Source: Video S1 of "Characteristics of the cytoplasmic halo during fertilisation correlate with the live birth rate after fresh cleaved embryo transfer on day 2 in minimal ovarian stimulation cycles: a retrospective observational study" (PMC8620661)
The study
The authors review time-lapse records of human embryos from fertility treatment in natural or minimal-stimulation cycles. They annotate cytoplasmic and pronuclear events during fertilisation and compare them with patient characteristics and with the outcome of embryo transfer on day 2.

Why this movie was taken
It is an example record of one fertilised human oocyte, chosen to show the cytoplasmic wave (a radial wave in the cytoplasm), the pronuclei and the cytoplasmic halo (a translucent zone at the edge of the cytoplasm, related to movement of granules). Single panel, unstained transmitted-light images, no fluorescent marker, from an EmbryoScope+ incubator at 37 °C. Images were taken every 10 min; 294 frames. The label reads "Well 1" and the printed clock runs from 0.1 h to 47.2 h; what its zero refers to is not stated. Whether this oocyte was fertilised by conventional insemination or sperm injection is not stated. No scale bar; mean oocyte diameter in the study was about 113 (unit not given, presumably µm).

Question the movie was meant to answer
What changes are seen in the cytoplasm and pronuclei of a fertilised oocyte, when, and where do they lie relative to each other?

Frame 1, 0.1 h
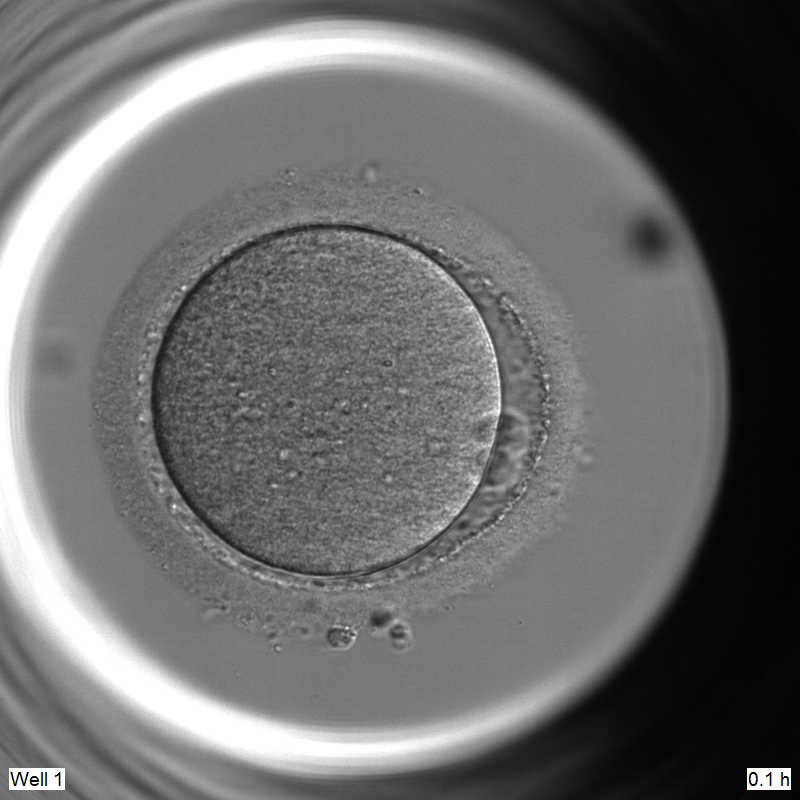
A human egg sits inside its zona pellucida, the glycoprotein coat that sperm must cross or, in sperm injection, the needle. A few cells or cell remnants, probably from the cumulus, still cling to the coat. In mammalian eggs generally, sperm PLC-zeta sets off repeated calcium rises; these release cortical granules, which harden the zona, and let the egg leave metaphase II and expel a second polar body. Each parental chromatin set then builds a pronucleus. The sperm centrosome organises a microtubule aster that helps draw the pronuclei together, while motors and cytoskeleton redistribute organelles. The record asks when and where this shows as a cytoplasmic wave, pronuclei and a peripheral halo.

At this point the egg is a single undivided cell with no visible pronucleus, so it is probably before or early in the response to sperm; one image cannot tell which. Fine granules fill the cytoplasm out to the membrane without a clear halo, suggesting that organelles have not yet withdrawn from the cortex; the brighter flank probably reflects oblique lighting. The perivitelline space widens on one side and holds granular and rounded material, probably including the first polar body, perhaps fragmented. A second polar body cannot be identified with confidence.

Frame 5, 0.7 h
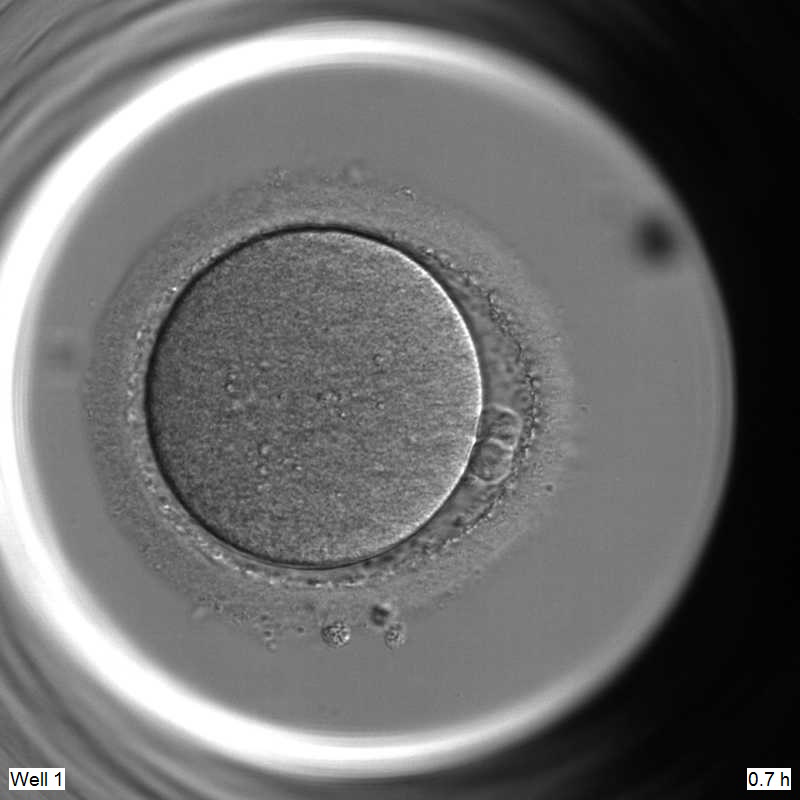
The egg appears to be shrinking slightly away from its zona. Its diameter falls by about 3–4% over roughly half an hour while the zona's inner boundary hardly changes, so the perivitelline space widens, mostly on the polar body side. In activated mammalian eggs, cortical granule exocytosis and fluid loss can enlarge this space. That may be under way here, but osmotic adjustment after handling would look similar, and a focal shift may exaggerate the loss.

Two rounded, membrane-bound bodies now stand out side by side against the egg, and the egg surface forms a small point where they meet. They could be the first and second polar bodies, placing the egg past meiosis II, or two pieces of the first. Both were already faintly present at 0.1 h, so extrusion was not seen here.

The cytoplasm remains granular to the membrane, with no pronucleus, radial wave or halo, so large-scale organelle redistribution has not visibly begun.

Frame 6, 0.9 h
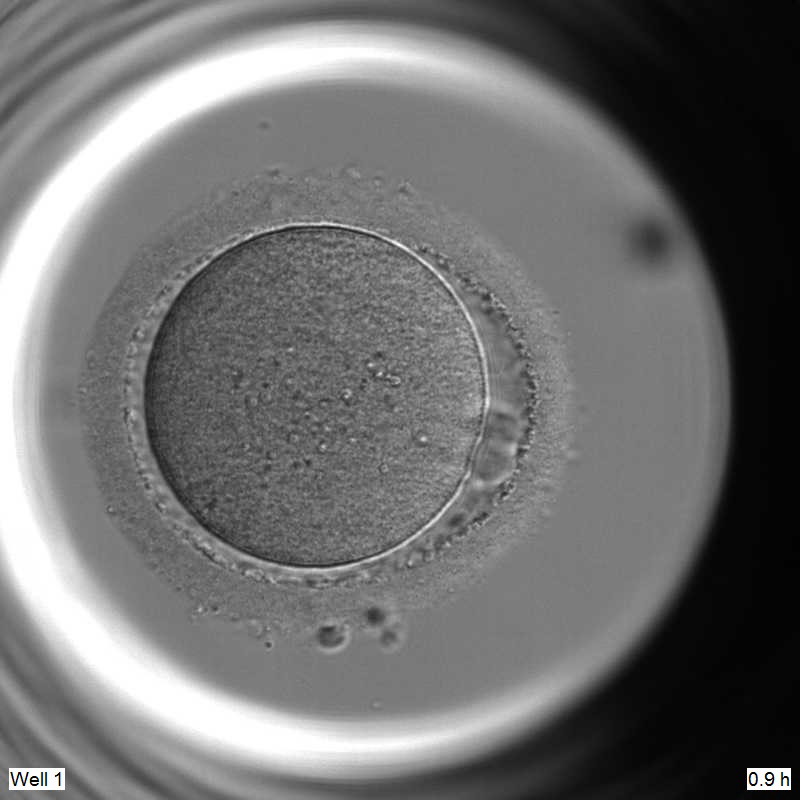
The egg shows no convincing change of state over these roughly ten minutes: it remains one rounded cell, with granules reaching the membrane and no pronucleus, radial wave or halo. The small refractile inclusions, probably vesicles or lipid-rich bodies, stand out more in the central cytoplasm. However, the polar bodies and the attached cells outside the zona have blurred at the same time, so a different focal plane explains this better than organelles gathering inward.

The egg's outline is now about 1–2% wider, which weakens my earlier reading of shrinkage: part of that fall was probably focal, and continued fluid loss is not supported. The two polar-body-like structures still lie in the widest perivitelline space, against a slightly flattened stretch of egg surface, and their identity remains unsettled. If sperm-triggered calcium signalling or aster growth is under way, it has not yet moved organelles enough to show in unstained cytoplasm.

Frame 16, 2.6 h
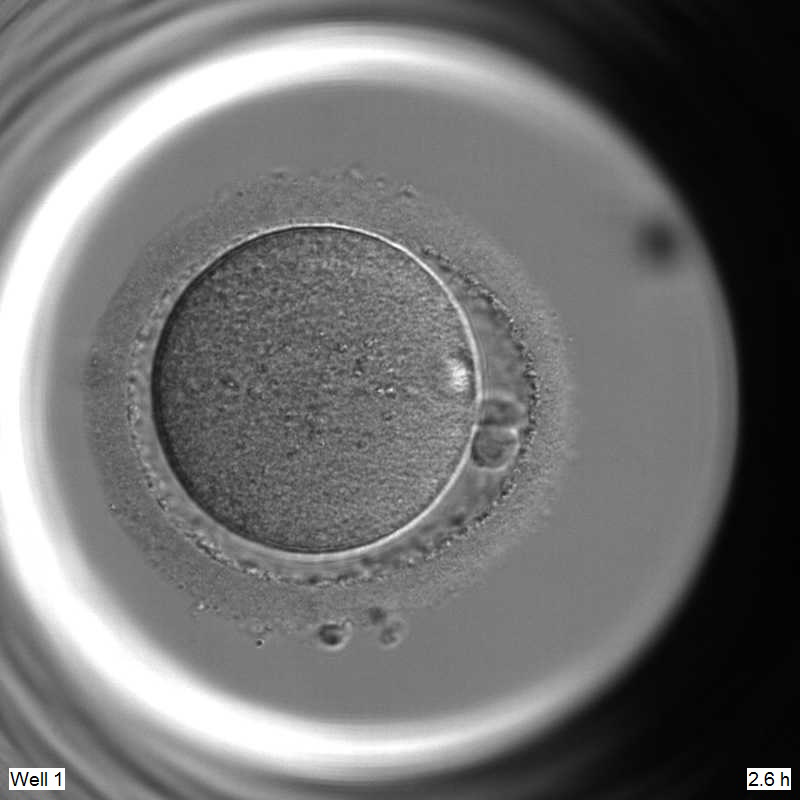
The egg may be starting to expel its second polar body: a bright, compact patch has appeared just beneath its membrane, beside the two polar-body-like structures, and was absent about 20 minutes earlier. The metaphase II spindle often lies in the cortex near the first polar body, and a small surface bulge just above or below focus would refract light this way. A fertilisation cone, where cortex rises over sperm chromatin, is an alternative. If this is the second polar body, the two bodies already outside are probably a fragmented first one, not first and second.

The egg has also shrunk gradually, by 4–5% in diameter, while the zona stays nearly constant, so the perivitelline space is wider. This steady trend revises my 0.9 h doubt: sustained volume loss now looks likely, as activation or osmotic adjustment could cause.

Granules still reach the membrane, without pronucleus, radial wave or halo.

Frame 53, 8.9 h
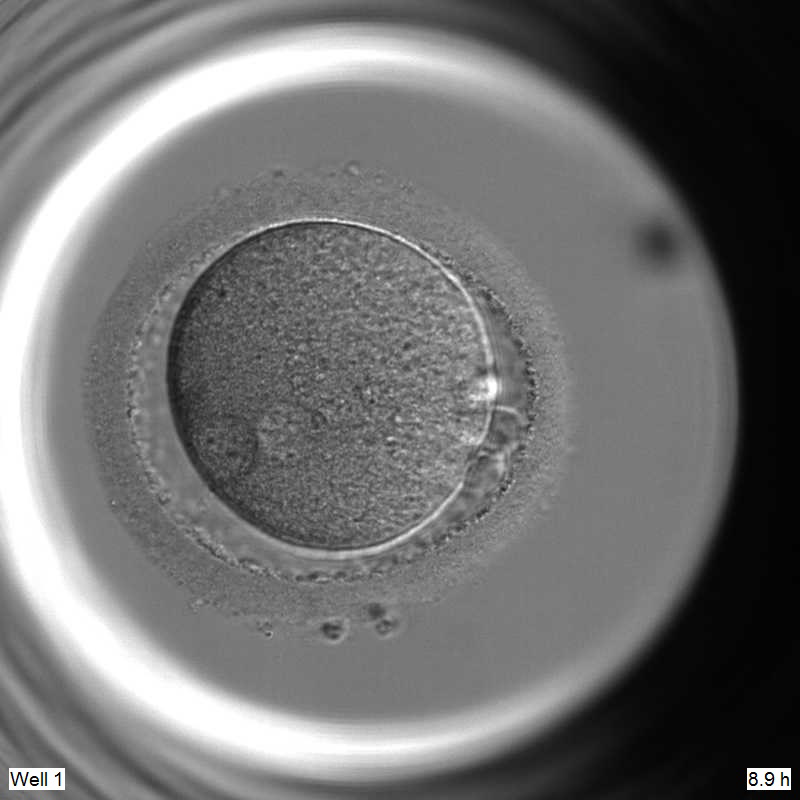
The zygote sends a cytoplasmic wave across its interior, then builds two pronuclei behind it. From about 3.9 h, fine granularity drops near the cortex far from the polar bodies, and this zone spreads inward to reach the egg centre by about 5.1 h, roughly 0.5 µm per minute if the egg is near the study's mean size. Refractile inclusions gather ahead of it in an arc and shift toward the polar-body side until about 6 h, when granularity behind the front begins to recover. A growing sperm aster is the likely driver; similar waves have been traced to it in rhesus zygotes (PMC6814755).

A pale pronucleus appears at 6.2–6.4 h, about a third of the way from centre to cortex, and a second lies beside it by 6.9 h. The pair then moves outward, not inward, toward the cortex where the wave began; by 8.1 h the leading pronucleus nearly touches it, after travelling about 20 µm. Dark specks in it are probably nucleolar precursors. In rhesus zygotes the female pronucleus travels to a cortical male one along aster microtubules (PMC6814755), but parental identity cannot be read here.

The nearby cortex flattens slightly. The egg's diameter is stable, but the egg shifts toward the polar bodies. The bright cortical patch has lasted over six hours, so it is not a transient bulge; a polar body lying out of focus over the cell is possible.

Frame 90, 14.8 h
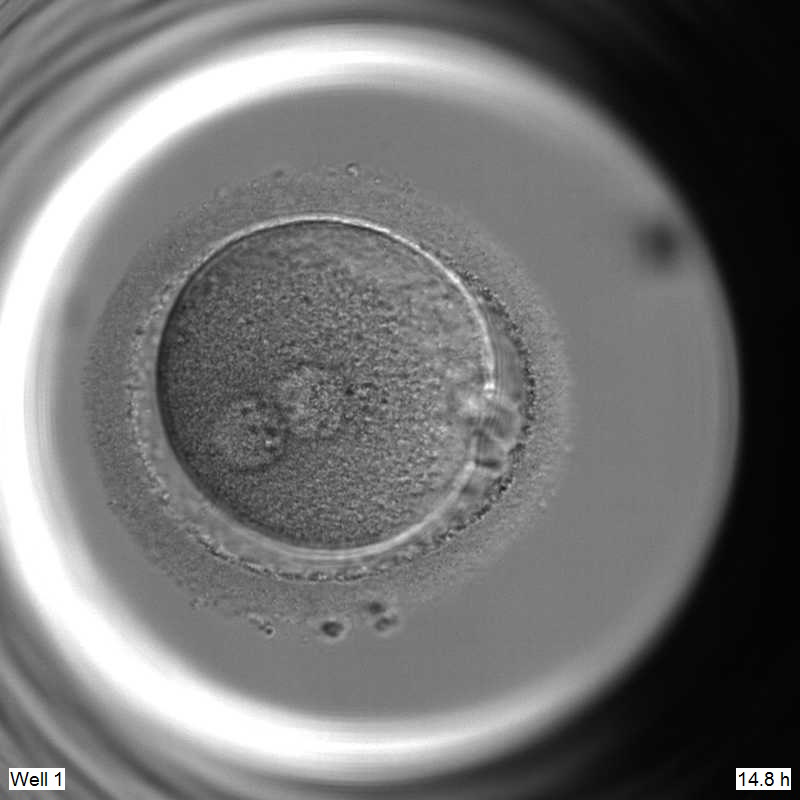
The zygote is now drawing its pronuclei and organelles inward, reversing the pair's earlier outward move, and a cytoplasmic halo is forming. Both pronuclei enlarge, probably as they import protein and their chromatin decondenses; DNA replication is likely under way but cannot be seen. The pair stays in contact while moving off the cortex, mostly after about 10.8 h, until the inner pronucleus lies near the egg centre. Dynein and centrosomal microtubules probably drive such centring.

From about 10–11 h, as the pair begins to leave the cortex, granules thin beneath the membrane on the polar-body side and the adjacent flank, and the smoother, asymmetric rim widens steadily through 14.8 h. Dark granules crowd beside the inner pronucleus, so organelles, probably including mitochondria, seem to be carried inward along the same microtubules.

By 14.8 h, the outer pronucleus's nucleolar precursors have shifted toward its partner, perhaps with chromatin gathering at the interface. The bright cortical patch stretches inward, then dims without vanishing; its nature remains unknown. The egg also regains about 2% in diameter.

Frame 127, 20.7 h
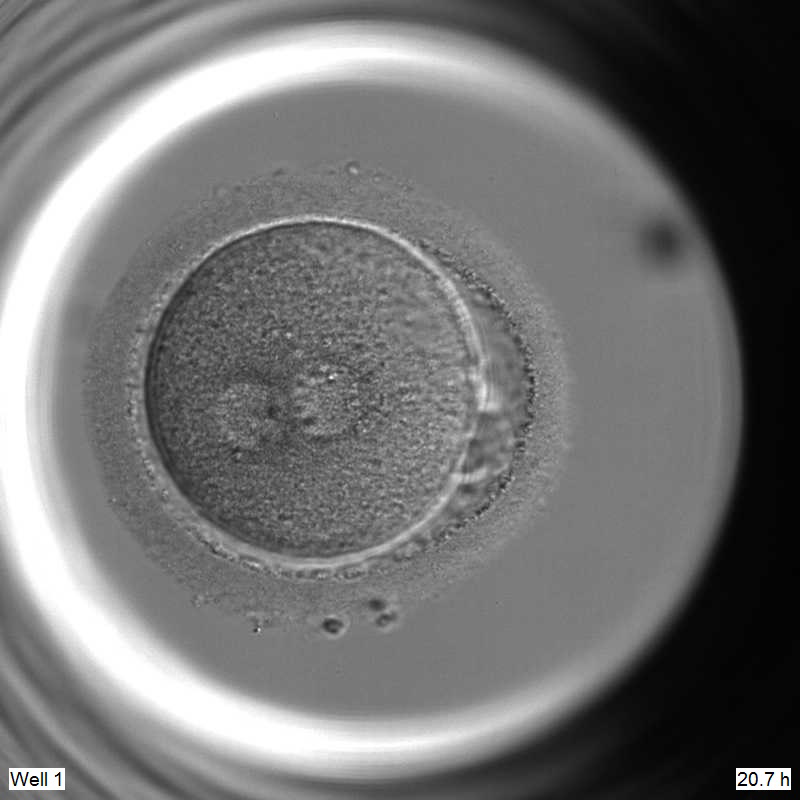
The zygote is still in interphase with two pronuclei, and it is finishing their alignment. The pair turns by roughly 20° until its long axis points approximately toward the polar bodies, with the inner pronucleus at the egg centre and the outer one farther from the cortex. Dynein pulling on microtubules probably drives this turn, which would help prepare the first spindle.

Dark specks, probably nucleolar precursors, increasingly lie along the facing sides of both pronuclei, supporting chromatin gathering at the interface. The outlines soften by 20.7 h, but both pronuclei remain, so envelope breakdown is not established.

The halo is clearest at about 16–18 h on the polar-body side and adjacent flank, where it reaches inward by about a quarter of the egg's radius. From about 19 h its inner border blurs as granules partly return. Granules beside the inner pronucleus form faint streaks toward that cortex, as microtubule tracks might produce.

The egg shifts away from the polar bodies and enlarges slightly. The cortical patch remains until about 18.8 h, then flattens against the membrane.

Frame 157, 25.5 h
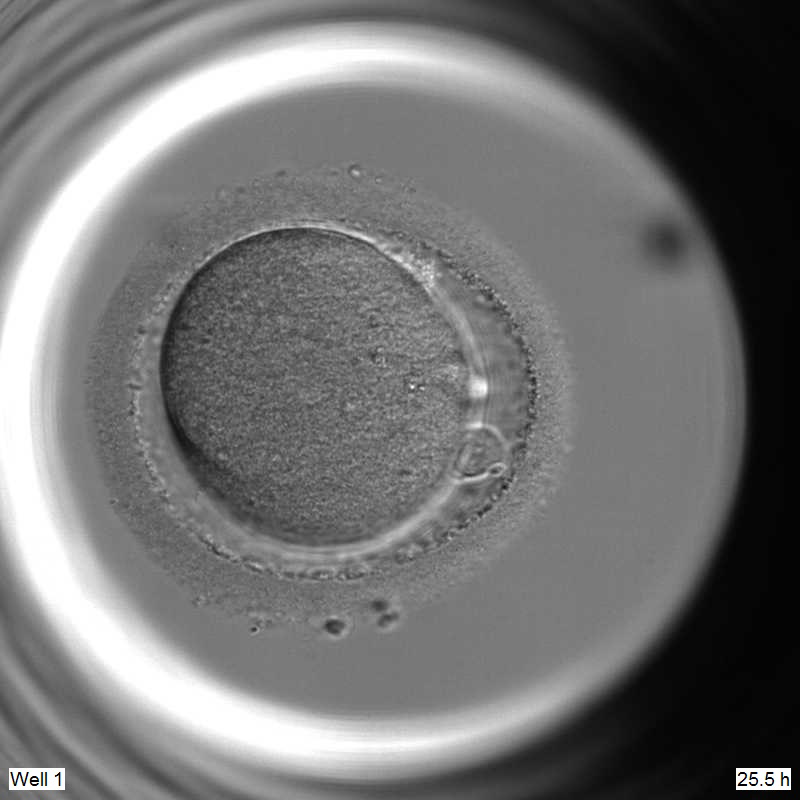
The zygote has entered its first mitosis: both pronuclear envelopes break down, ending the two-pronucleus stage. The pair remains in contact through 22.9 h; at 23.1 h the inner pronucleus is barely discernible while the outer is still outlined, and by 23.2 h neither is visible, so the two fade within about 20 minutes of each other. CDK1-driven lamina disassembly probably lets spindle microtubules reach both chromosome sets, but the spindle cannot be resolved here.

A remnant of the halo persists on the flank until about 22.5–22.8 h, then granules even out as the pronuclei fade. Refractile inclusions that crowded the inner pronucleus scatter toward the polar-body side from about 22.5 h, just before the envelopes go. Interphase microtubules giving way to a spindle would release organelles this way.

The egg's diameter changes little until 25.3 h, then narrows by roughly 6% in about ten minutes and withdraws from the zona opposite the polar bodies, where its margin flattens slightly. Actomyosin tension before cleavage is likely, although a focal shift may contribute; mouse zygotes also round up and lose cross-sectional area just before cytokinesis (PMC8713988). No furrow is visible yet.

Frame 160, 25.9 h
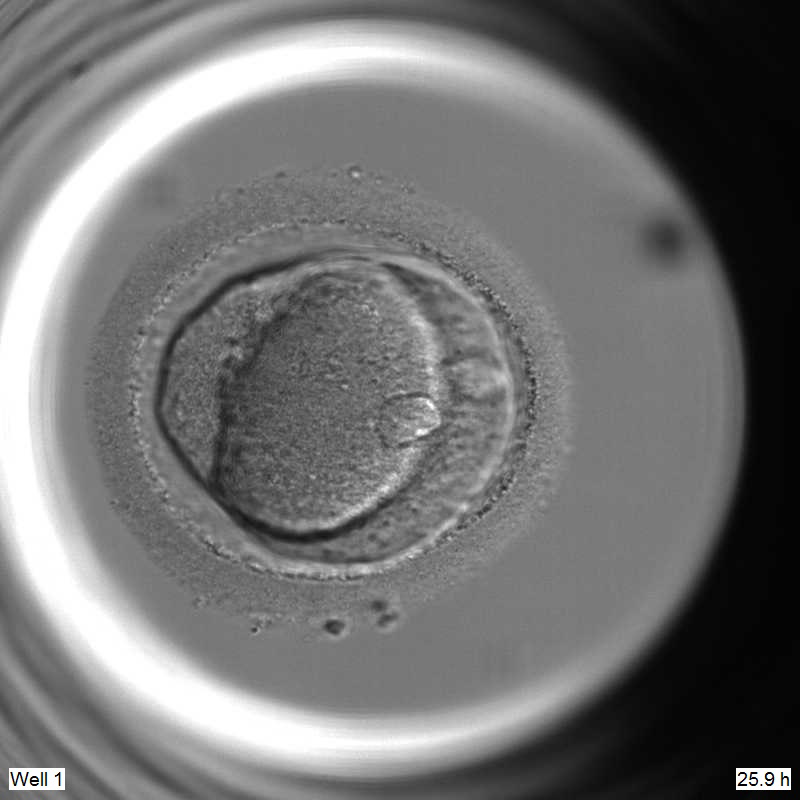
The zygote completes, or nearly completes, its first cleavage: within about ten minutes of 25.5 h, two blastomeres lie partly over one another, and the lens-shaped central area is their overlap rather than a third cell. Their outlines meet in a notch where the margin had flattened at 25.5 h, so that flattening was probably the early furrow. Anaphase was presumably under way by then, with RhoA activating an actomyosin ring between the separating chromosomes. Closure of the midbody bridge cannot be judged, and no nuclei are visible.

The overlap then widens to 25.9 h, as the blastomeres roll over or flatten against each other inside the zona. One now occupies much of the perivitelline space on the polar-body side. A polar-body-like structure shifts inward onto the edge of the overlap, probably carried by these movements.

The cell margins become scalloped and angular, and folds run inward near the former cortical patch, suggesting transient cortical contraction and membrane remodelling after furrowing.

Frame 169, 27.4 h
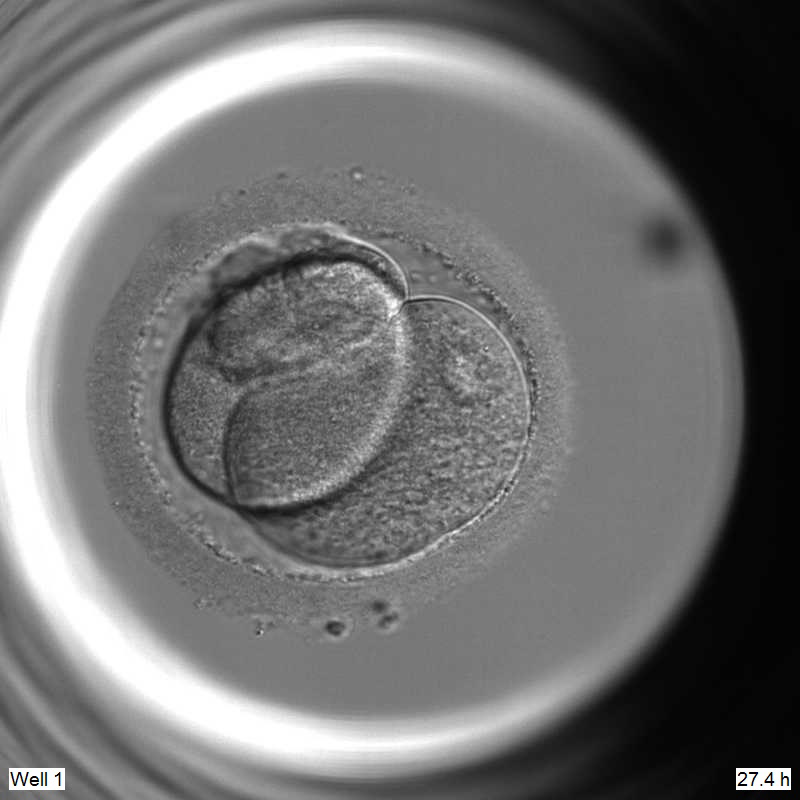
The two blastomeres remodel their surfaces strongly soon after the first furrow, and no new cleavage is seen. By 26.1 h, lobes ruffle one edge of the overlap; by 26.4 h they spread into a field of folds across the overlying blastomere, while its partner indents. By 26.7 h a line running to the far notch separates a smooth overlap from a creased area. The overlying cell's outer margin stays continuous across this line, with only the notches left by first cleavage, so the line is better explained by the partner's edge seen through the cell, or by a deep fold, than by a new cell boundary. A third cell after a multipolar spindle, or a large anucleate fragment, cannot be excluded in one focal plane. The creased area then smooths into an oval, as a lobe pushes out beneath the zona and reaches the cleft by 27.4 h.

Actomyosin tension probably buckles surplus membrane, which flattens as the cortex relaxes, so the remodelling noted at 25.9 h was not yet subsiding. A pale oval near the former cortical patch could be a re-forming nucleus, but no envelope is resolved, and its place suits the same long-lived structure seen through the cell.

The blastomeres meanwhile round up, and the polar-body-like structure drops out of view.

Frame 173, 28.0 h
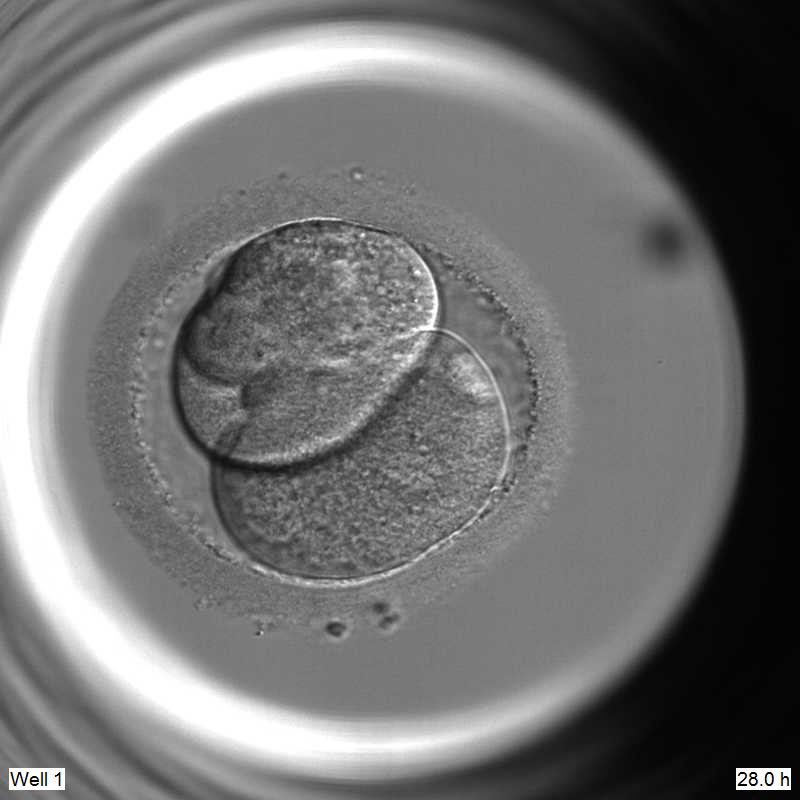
The embryo is smoothing its cortex and settling into a more compact arrangement. The overlying blastomere swells against the zona, fastest between 27.5 and 27.8 h; its lobe and the creased area come to share one smooth outline filled with coarse granules and refractile inclusions. Cytoplasm probably flows into the lobe as cortical tension evens out, taking up the folded membrane. This argues further against a third compartment, although a curved internal border still runs from the cell's flank to the shrinking overlap, so a third cell or deep fold remains possible.

The other blastomere draws back from the zona on the former cortical-patch side and extends more clearly beyond its partner, as if the cells are rolling apart. The pale oval there becomes a compact bright patch against the membrane by 28.0 h, which further weakens a nuclear reading; a local organelle-poor cortex, a surface fold or an overlying body fits as well. A small rounded body beneath the zona, a polar body or membrane lobe, disappears from view beside the swelling cell.

